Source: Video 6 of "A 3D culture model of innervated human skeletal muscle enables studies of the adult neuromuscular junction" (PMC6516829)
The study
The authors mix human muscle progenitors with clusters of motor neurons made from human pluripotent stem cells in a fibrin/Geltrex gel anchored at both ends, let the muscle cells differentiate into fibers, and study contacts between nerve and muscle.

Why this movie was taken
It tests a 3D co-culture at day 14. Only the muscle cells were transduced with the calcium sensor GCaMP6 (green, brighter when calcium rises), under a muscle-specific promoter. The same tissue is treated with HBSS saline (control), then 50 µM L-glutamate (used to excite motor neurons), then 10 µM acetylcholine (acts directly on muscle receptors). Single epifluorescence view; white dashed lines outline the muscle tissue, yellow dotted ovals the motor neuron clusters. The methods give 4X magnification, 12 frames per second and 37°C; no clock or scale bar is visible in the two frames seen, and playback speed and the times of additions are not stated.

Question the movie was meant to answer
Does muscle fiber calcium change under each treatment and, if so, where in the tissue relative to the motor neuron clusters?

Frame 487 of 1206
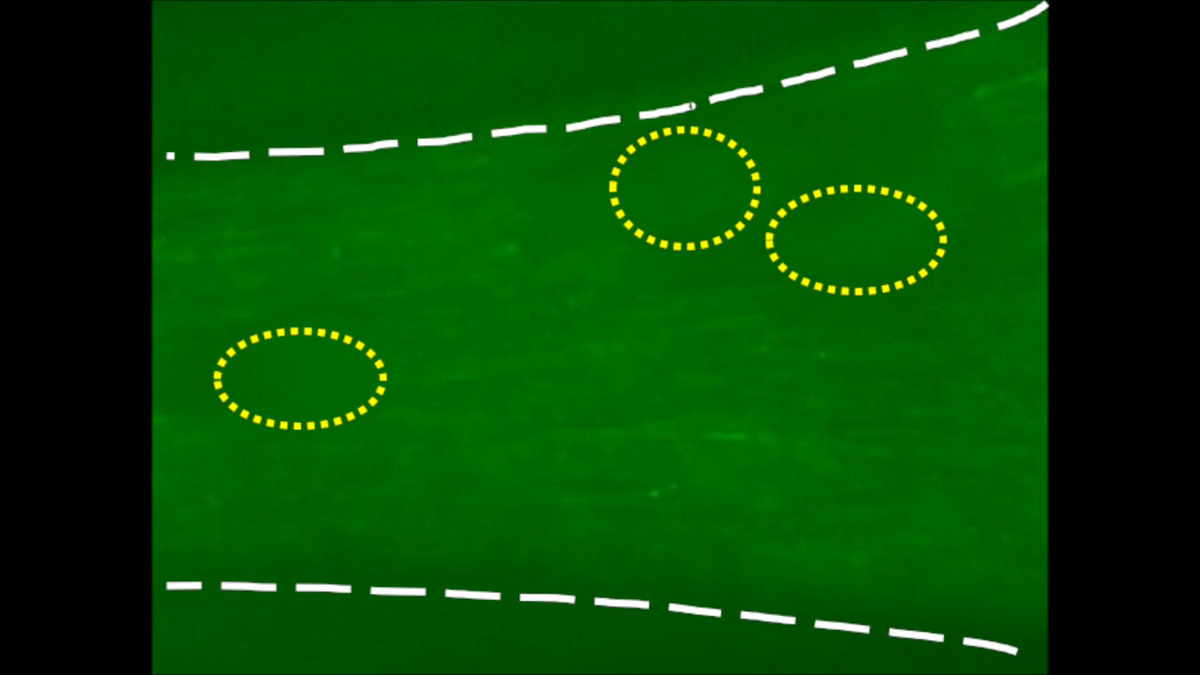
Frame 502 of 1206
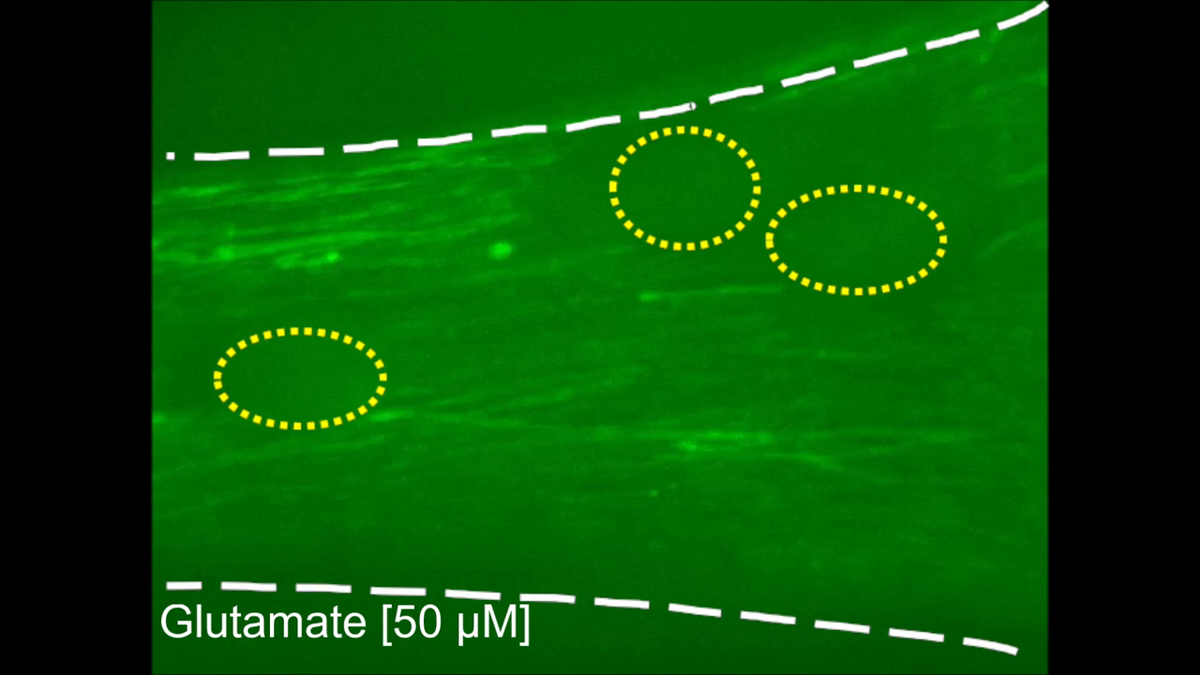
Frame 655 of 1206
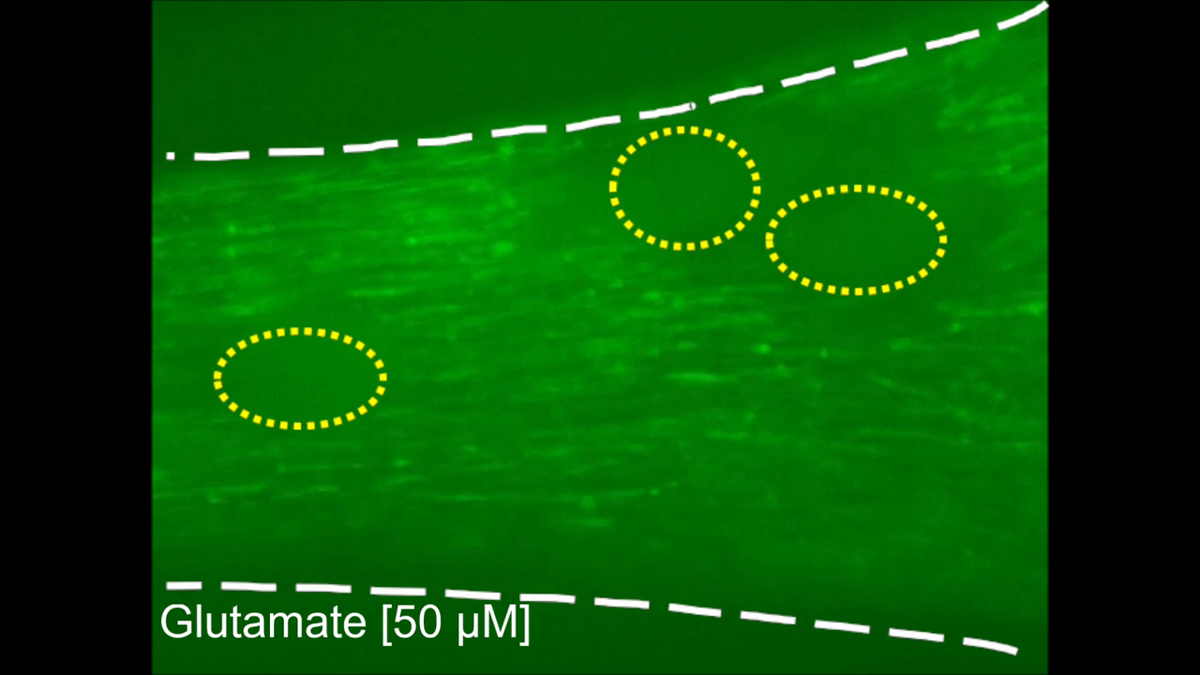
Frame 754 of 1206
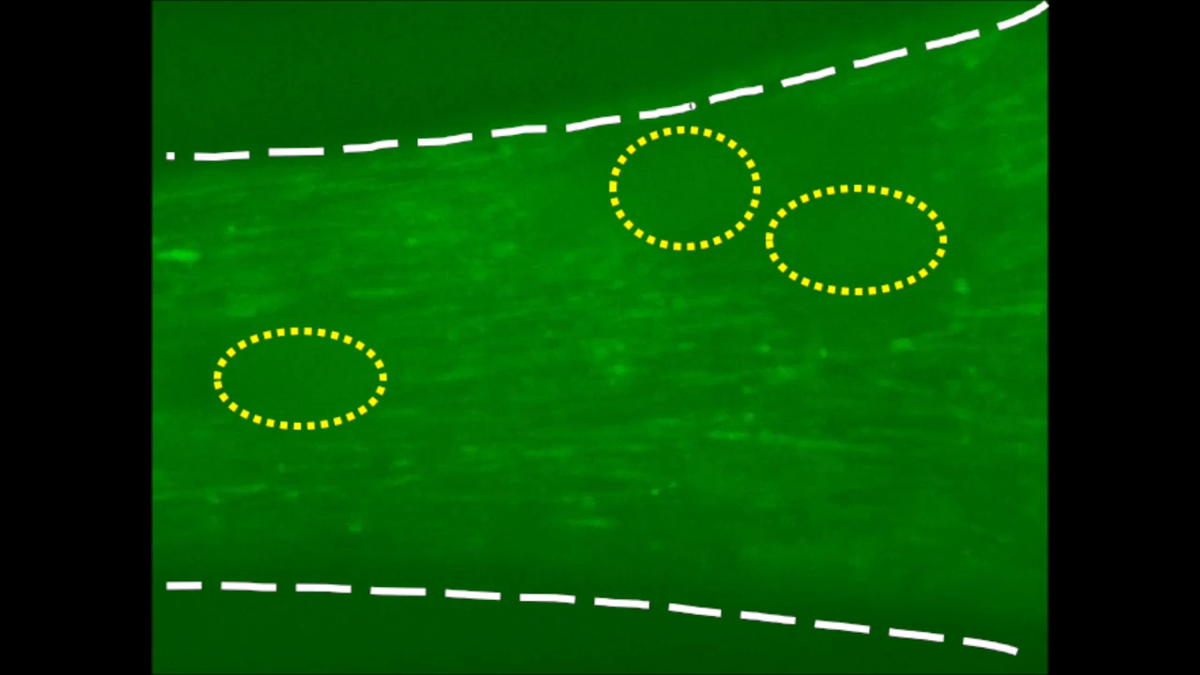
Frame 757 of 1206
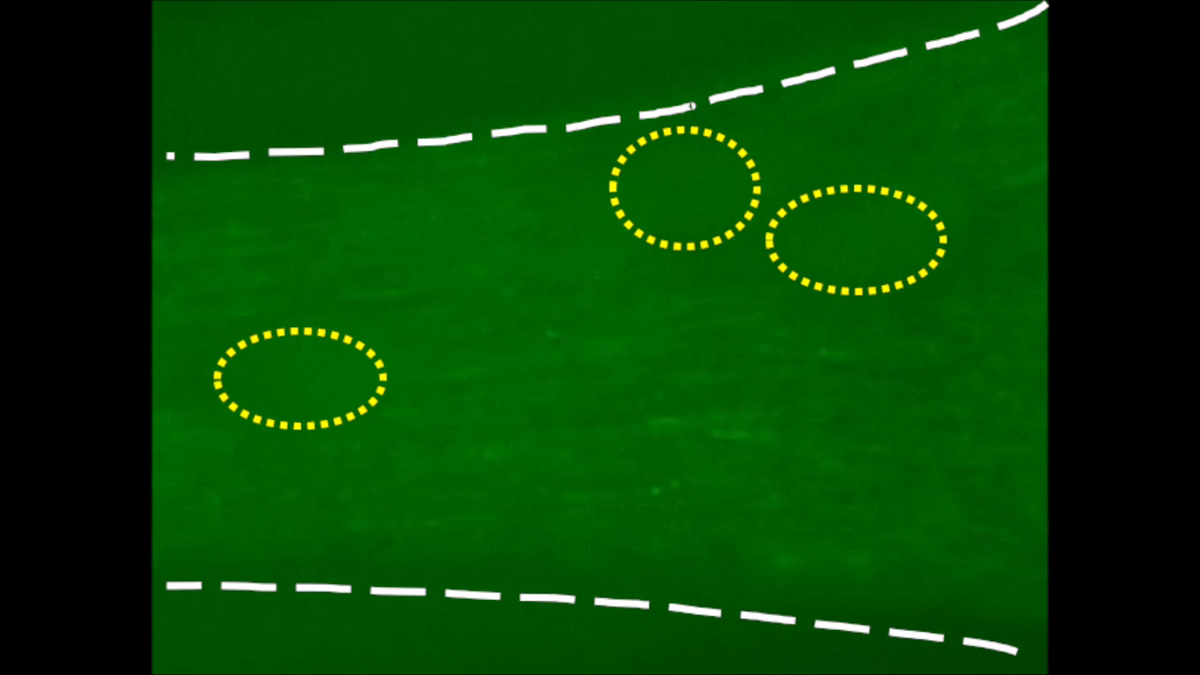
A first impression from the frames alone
Glutamate evokes rhythmic fiber pulses that are out of step between neighbors. Seen in the notes' frame-by-frame tracking: many fibers pulse about every 1.5-2.5 s, speed up slightly late, and do not follow one shared beat, while acetylcholine gives a smooth rise. Inference: many independently firing motor neurons, or muscle with its own rhythm under weak steady depolarization. Bath glutamate might be expected to make a coupled cluster burst as a unit, so the lack of a shared beat needs explaining.

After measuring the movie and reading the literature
Glutamate makes neighbouring muscle fibers pulse out of step
When nerve cells in this lab-grown human nerve-muscle tissue were excited with glutamate, many muscle fibers flashed regularly about 1.5 times a second, and in 47 of 48 side-by-side pairs of measured spots the flashes were not locked together, although what sets each beat was not tested.

Not tested first: which cell sets the rhythm. No neuron was imaged, no low steady acetylcholine was given to muscle alone, and no blocker was added once trains had begun.

What is seen is real. Under glutamate, fibers give brief calcium pulses, rising over about 0.2 s and falling over about 0.3 s, with in-plane movement below 0.25 pixel. In 6.5 s, 51 of 68 active sites, about 27 putative fibers, gave six or more pulses, at a median interval of 0.66 s and CV 0.20. The first reader's 1.5-2.5 s is too slow because the file plays at about 30 frames per second. Speeding up did not survive counting by fiber: 15 faster, 7 slower, of 27.

Neighbours are out of step. Of 48 side-by-side pairs chosen by position alone, one was locked above r 0.5; along one line, where a single fiber is likely, 16 of 53 were. Allowing delays up to 1 s, the mean best match equals shuffled trains (0.327, 0.323), below an injected shared beat (0.42). Independence is not complete: 10 of 351 pairs lock with a delay, against 1.4 expected, and mean side-by-side correlation is slightly above chance.

Across movies, trains under glutamate recur in 3 of 3 co-cultures. Unlocked neighbours recur in Video 12 (42 of 43) and in Video 9 after Waglerin (23 of 24); Video 9 before it has too few pairs (4 of 6), and Video 7 has more synchrony than chance (5 of 24 locked). Repeating sites in Video 7 go 5, 64, 3, 0 for before, glutamate, BOTOX and d-tubocurarine, but total sites were 145 before and 144 during glutamate, and the blocked segments were dimmer. In the main movie 4 of 6 sites pulsed before anything was added, and saline alone raised 30 sites. Glutamate therefore increases trains rather than creating them.

I favour unsynchronised motor neurons driving few fibers each (about 50%) over self-pacing muscle under weak acetylcholine (about 40%).

The paper plots brightness, area, Waglerin reduction and end-plate potentials, and describes contraction in unison in Video 7 while arguing that most motor neurons do not trigger synchronous release. I found no fiber timing. The nearest paper opened, PMC7599749, has the rate and nicotinic dependence but reports a unified network. What remains new is modest: fiber-by-fiber timing in one tissue over under nine seconds, partly repeated in two others.

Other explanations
1. Muscle pacing itself under steady weak ACh release, about 40%. For: regularity, near-independence of side-by-side pairs (47 of 48), authors' view that basal release rises without synchronous release, 4 pre-glutamate sites pulsing at median 0.71 s. Against: excess of delayed locked pairs (10 of 351); of the 3 regular pre-glutamate sites followed outside the tissue-edge site, none clearly kept its rhythm. Fig 1 supp 3E shows no miniature potentials in muscle alone, which does not test this. Smooth response to 10 uM ACh does not refute it: strong dose, near-saturated image.
2. Direct action of glutamate on muscle, <5%: Video 3 muscle alone, 1 repeating site; block in Video 7.
3. Motion, codec, focus or splice, <3%: small in-plane motion, sign-preserving pulses, site-specific phases. Axial motion not measured.
4. One shared beat with fixed delays, about 5%: mean best-lag correlation equals surrogate and is below an injected shared beat; power is modest.

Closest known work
Nearest: PMC7599749 (passages opened). Human myoblasts with rat spinal explants contract at about 1.2 Hz, more with L-glutamate, stop with alpha-bungarotoxin or d-tubocurarine; contraction described as a unified, synchronous network. Same: rate, glutamate and nicotinic dependence. Left as new: in this 3D tissue, fiber-resolved timing and 47 of 48 side-by-side pairs not locked.
PMC9973451 (passages opened): 3D human co-culture, muscle GCaMP6, glutamate, TTX control; calcium shown as mean of ROIs; no phase in passages read.
PMC3953473 (passages opened): TTX-sensitive spontaneous end-plate potentials in mouse co-culture; no fiber phases in passages read.
PMC7064368 (passages opened): neuron cultures move from random spikes to synchronous bursts; muscle-conditioned medium speeds this. Explains why a young cluster need not burst as a unit.
PMC8282350 (passages opened): miniature potentials; human co-cultures did not contract spontaneously.
PMC4273590 (abstract opening only): fibrillation of denervated muscle, background for rival 1.
No search was exhaustive.

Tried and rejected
Changed from my first version: (a) the speeding-up is withdrawn, not significant per fiber; (b) the small zero-lag excess across sites came largely from several sites per fiber, though a small delayed excess remains; (c) the claim that Video 12 has a shared beat is withdrawn, as its blocks lie along fibers; Video 7 does keep some across-fiber synchrony; (d) raw site counts in Video 7 are not evidence for onset with glutamate, 145 before and 144 after.
A first Video 12 run in a check used wrong frame numbers and is discarded; a check corrects it. A check's fiber grouping merged whole bundles in Video 7 (45 sites to 7), so its null there is not used.
Also rejected: 12 file frames per second; motion and codec as the source. Fixed rhythm carried over from before glutamate is not supported, on too few sites. Time bases of Videos 3, 7 and 12 are approximate. Detection thresholds depend on brightness, and sampling here is about 10 Hz, so faster spikes within a pulse are invisible.

